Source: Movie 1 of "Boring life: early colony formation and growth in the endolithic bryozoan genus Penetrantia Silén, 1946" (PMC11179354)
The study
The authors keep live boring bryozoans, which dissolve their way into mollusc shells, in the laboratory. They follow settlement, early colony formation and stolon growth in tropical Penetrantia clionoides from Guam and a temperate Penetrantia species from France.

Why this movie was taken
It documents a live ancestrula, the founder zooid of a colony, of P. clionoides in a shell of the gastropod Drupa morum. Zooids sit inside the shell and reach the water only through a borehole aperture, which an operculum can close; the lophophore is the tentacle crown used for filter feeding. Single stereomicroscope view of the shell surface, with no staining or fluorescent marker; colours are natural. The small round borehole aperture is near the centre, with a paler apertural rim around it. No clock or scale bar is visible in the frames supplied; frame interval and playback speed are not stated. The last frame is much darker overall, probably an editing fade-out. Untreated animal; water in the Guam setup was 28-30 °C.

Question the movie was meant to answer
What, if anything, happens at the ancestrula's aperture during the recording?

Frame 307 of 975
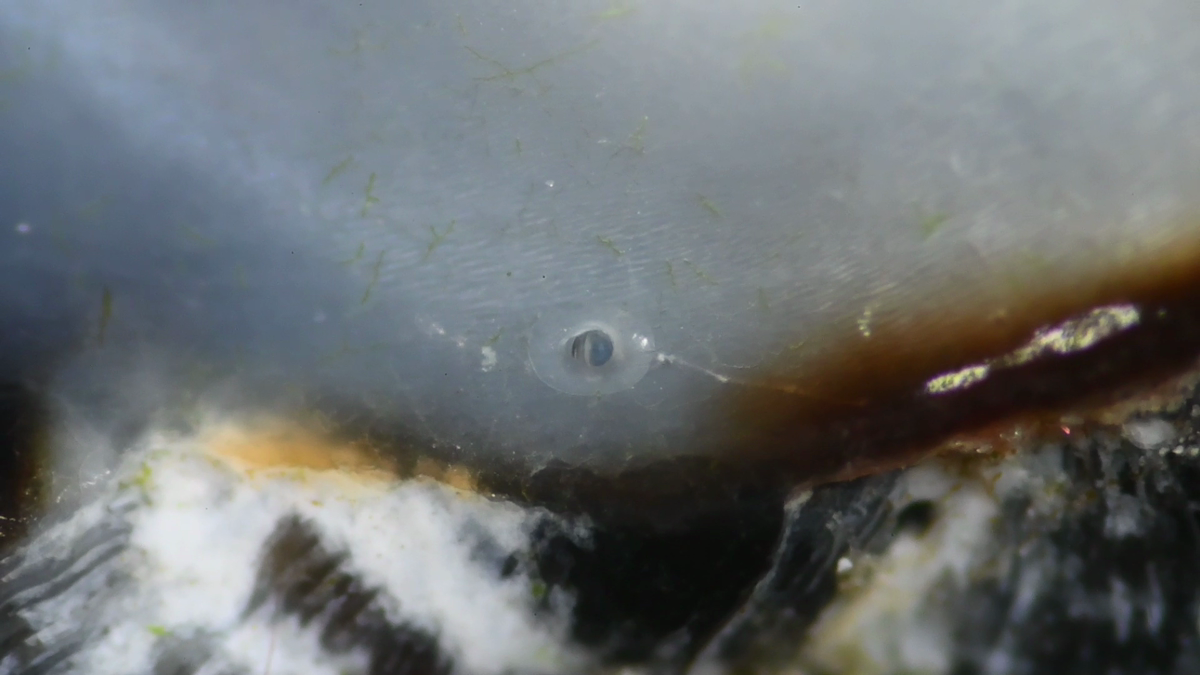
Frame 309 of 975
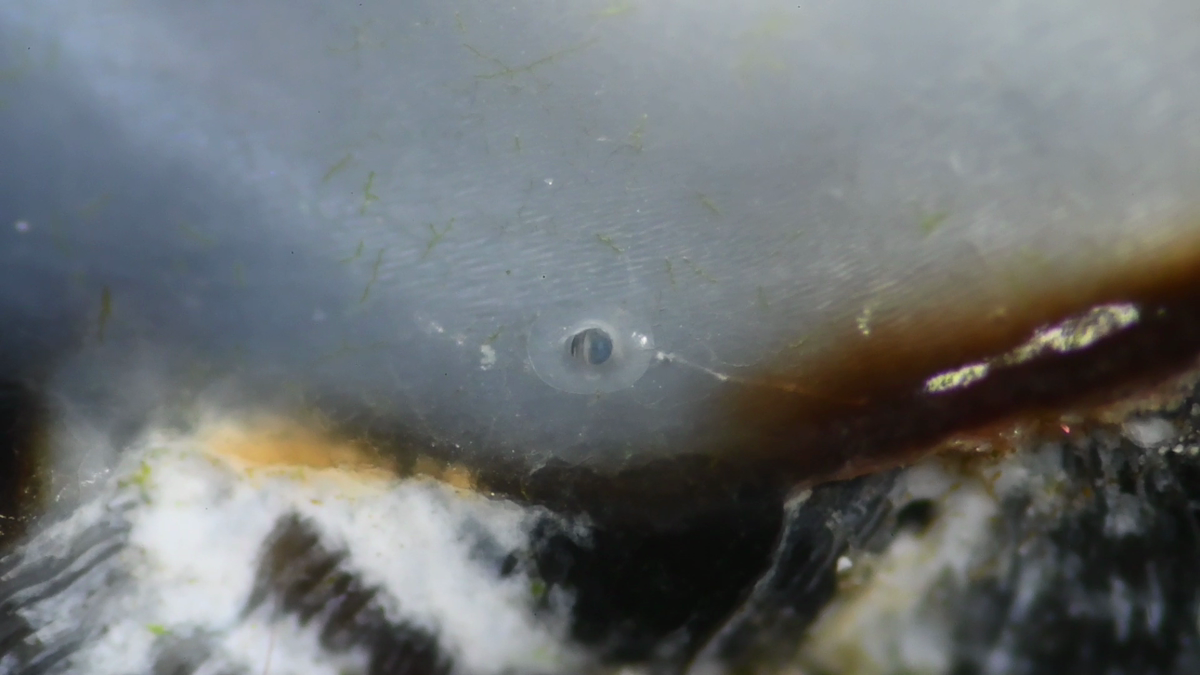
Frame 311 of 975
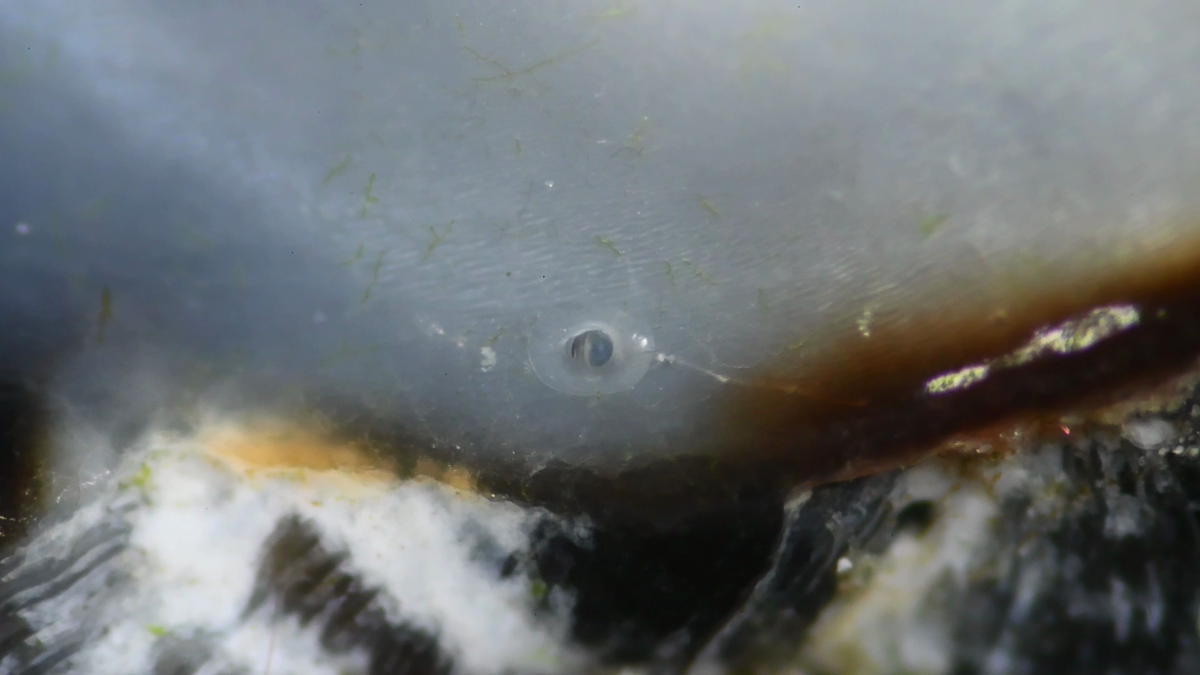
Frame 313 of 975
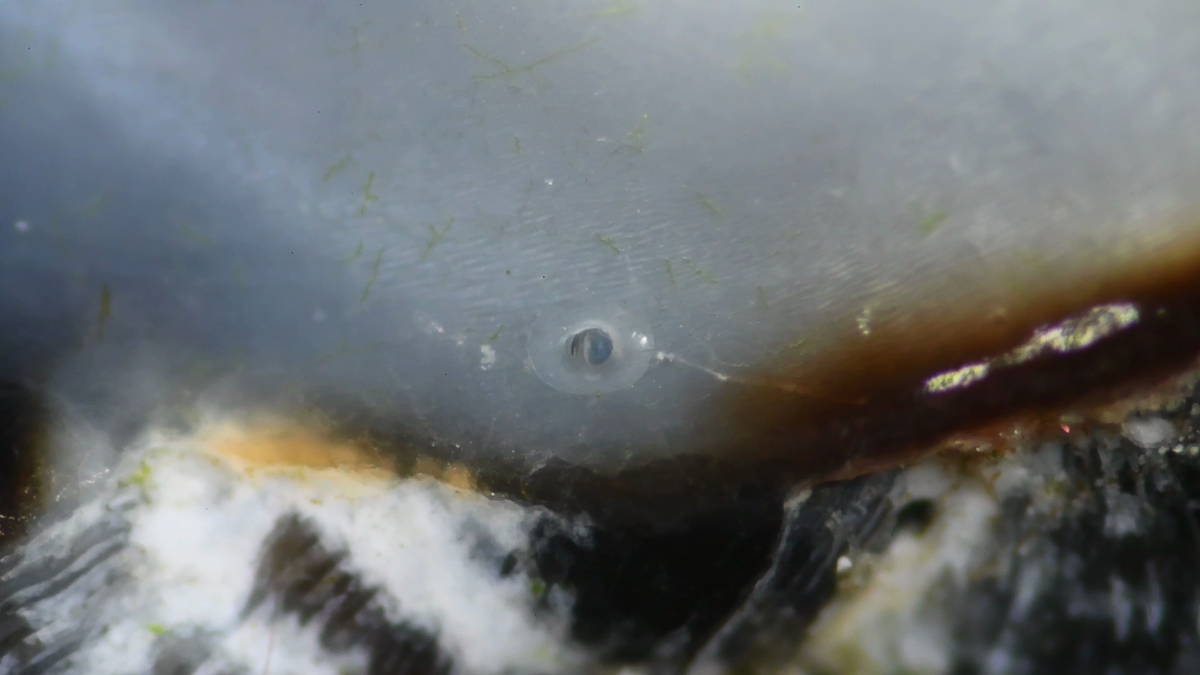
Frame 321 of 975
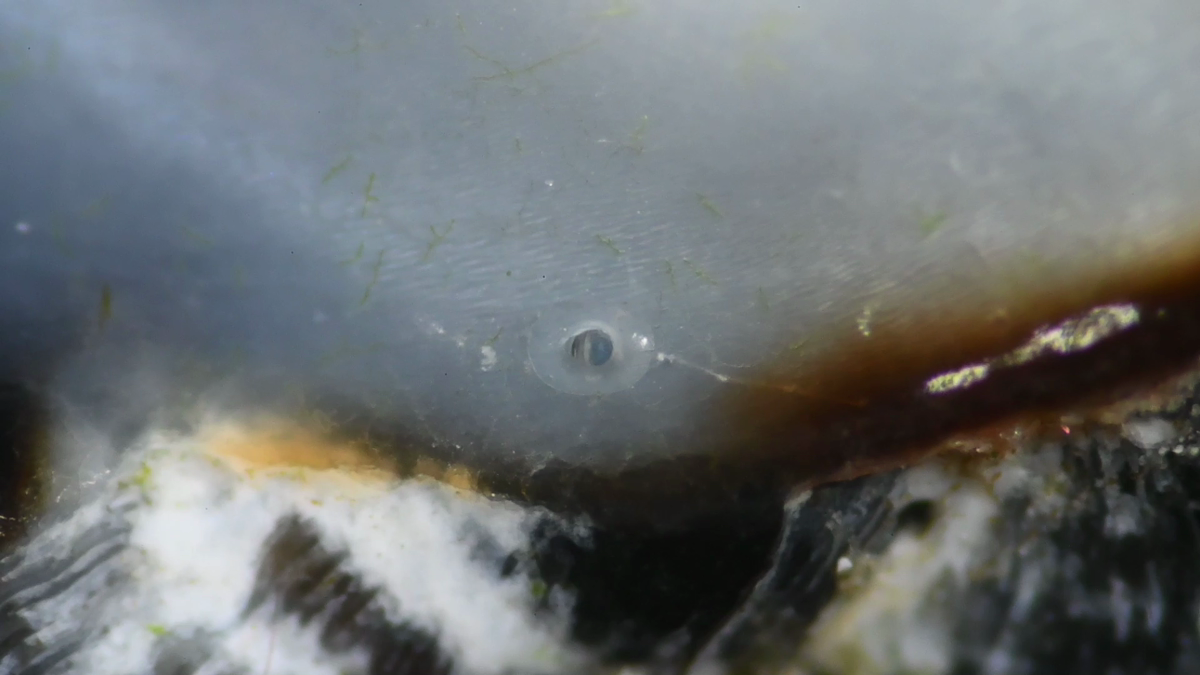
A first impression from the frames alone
The ancestrula withdraws its lophophore but leaves the operculum ajar for about 550 frames, then closes it with no visible trigger. Seen: by frames 273-275 the column and its long shadow are gone, yet the pale lid edge and the lid's short shadow persist until about 825, when the lid begins to close. No long shadow precedes the closure, so no lophophore is being pulled in. From general knowledge, operculate bryozoans usually shut the lid as the polypide retracts. Inference: in this ancestrula the polypide retractors and the opercular closers can act as separate behaviours. An ajar lid might serve as a ready posture or allow water exchange, or lid control in a young founder may be imperfect.

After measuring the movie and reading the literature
Lid stays ajar long after lophophore withdrawal
In one recording, a young shell-boring bryozoan whose lid was already open pushed its tentacles out briefly, pulled them back, kept the lid still and ajar for about 550 frames, then flicked it part-way shut and closed it slowly.

This rests on one animal, one protrusion and one closure. Three tests the mechanism needs (side view, known timing, repeats) cannot be run on this file; the other two movies are growth time-lapses that do not show lid motion.

A Penetrantia founder zooid lives in a hole in a snail shell, behind a hinged lid. Did it pull in its tentacle crown yet leave the lid ajar, and does that mean that lid and crown are controlled separately?

The observation stands, 1 of 1. The camera was steady and an empty shell patch constant. From frame 217 a column rises and throws a lengthening shadow; at 269-271 the shadow splays as if the crown begins to open; by 273 nearly all of it is gone. Until 825 the lid edge varies by only 0.14 px (300-823), the shadows match those before emergence, and averages show no spread tentacles, unlike Fig. 3C. Bursts of image change and a drifting object during this time did not move the lid measurably.

The setting changes the meaning. The lid was already ajar at the start and opened wider at about 131-140, before emergence. It was therefore not simply "left" open by a failed closure. But the match before and after is only in shadow: the gap is 8.65 grey levels darker and bluer afterwards, so what lies behind the lid had changed.

The claim that nothing is pulled in at closure is doubtful. The lid jumps about 10 px at 825-829. The gap strip dips at 827, then falls from 91 to 71 at 829-835 while the lid edge moves about 1 px; the lid then creeps shut. I infer that pale tissue remained near the doorway and dropped away. Altered lighting inside the hole is a live alternative, and the order of lid and gap changes is unresolved. A fully extended crown at closure is excluded as far as shadow and averages can show; partly advanced tissue is not. Cause, trigger and function are untested.

The source paper says only that the operculum began to move after 12 days and the lophophore then protruded. The nearest paper that I opened, PMC10689564, describes separate lid muscles in fixed zooids, leaves the closing mechanism open, and suggests passive closure by vestibular withdrawal. What is left as new is a single live record of ajar holding and fast-then-slow closure. A partly open waiting posture is, from general knowledge, unsurprising in bryozoans, though I did not find it in print here. A real but modest finding.

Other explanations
1. Independent control of closer and retractor, closing over an empty doorway (first reader's reading). For: no long shadow before 827. Against: the gap is pale until about 829 and darkens by about 18-20 levels at 829-835. About 0.17. 2. Lophophore stays expanded and transparent until 825. Against: shadows return to pre-protrusion values, aperture sharp, no tentacles, whereas Fig. 3C shows radiating tentacles. For: the inside of the aperture does differ from before protrusion. About 0.06. 3. Lid mechanically jammed. Against: ajar before emergence, closed smoothly later, no lodged object seen. About 0.03. 4. Gap darkening is lid shading or lost reflection, with no tissue movement. Against: lid edge moves only about 1 px at 829-835; for: first fall coincides with the lid jump at 827. About 0.14. 5. Splice or drift: no sign in drift or control patch. An unseen vibration could still have triggered closure.

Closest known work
Nearest opened: PMC10689564. Same: penetrantiids have paired operculum occlusors distinct from retractor and parieto-vestibular muscles, so separate lid movement is anatomically expected; the authors leave lid closure an open question and suggest passive closure by vestibular withdrawal. Differs: anatomy of retracted fixed zooids, no live timing. What is left as new: one live record of ajar holding and fast-then-slow closure in one ancestrula. PMC7317743 (opened): operculum closes the orifice after lophophore retraction; no delayed closure in the passages read. PMC10127044 (opened): cheilostome opercular nerves and occlusors; no behaviour in passages returned. PMC11418027 (opened): zooid states, not lid movement. PMC11258195: listed, not opened. Seven searches returned no live lid timing in Penetrantia. Classic behavioural papers (for example Winston 1978) were not available, so the behaviour may be well known.

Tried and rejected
First crop and kymograph missed the aperture; redone. Tested whether the crown stayed expanded until 825 by long averages and subtraction: no tentacles or fan shadow. The only check that the method can see a splayed crown is the brief fan at 269-271, itself my reading. The dip at 517 looked like a second peek but was a drifting object's shadow. Maximum-gradient and ridge-peak trackers jump between features in some frames, so only the right-edge gradient while it follows the lid and the centroid are used. My earlier statement that the animal returned to the same posture was too strong: shadows match, gap contents do not. My earlier statement that the lid jump may lead the gap darkening was also too strong (827).

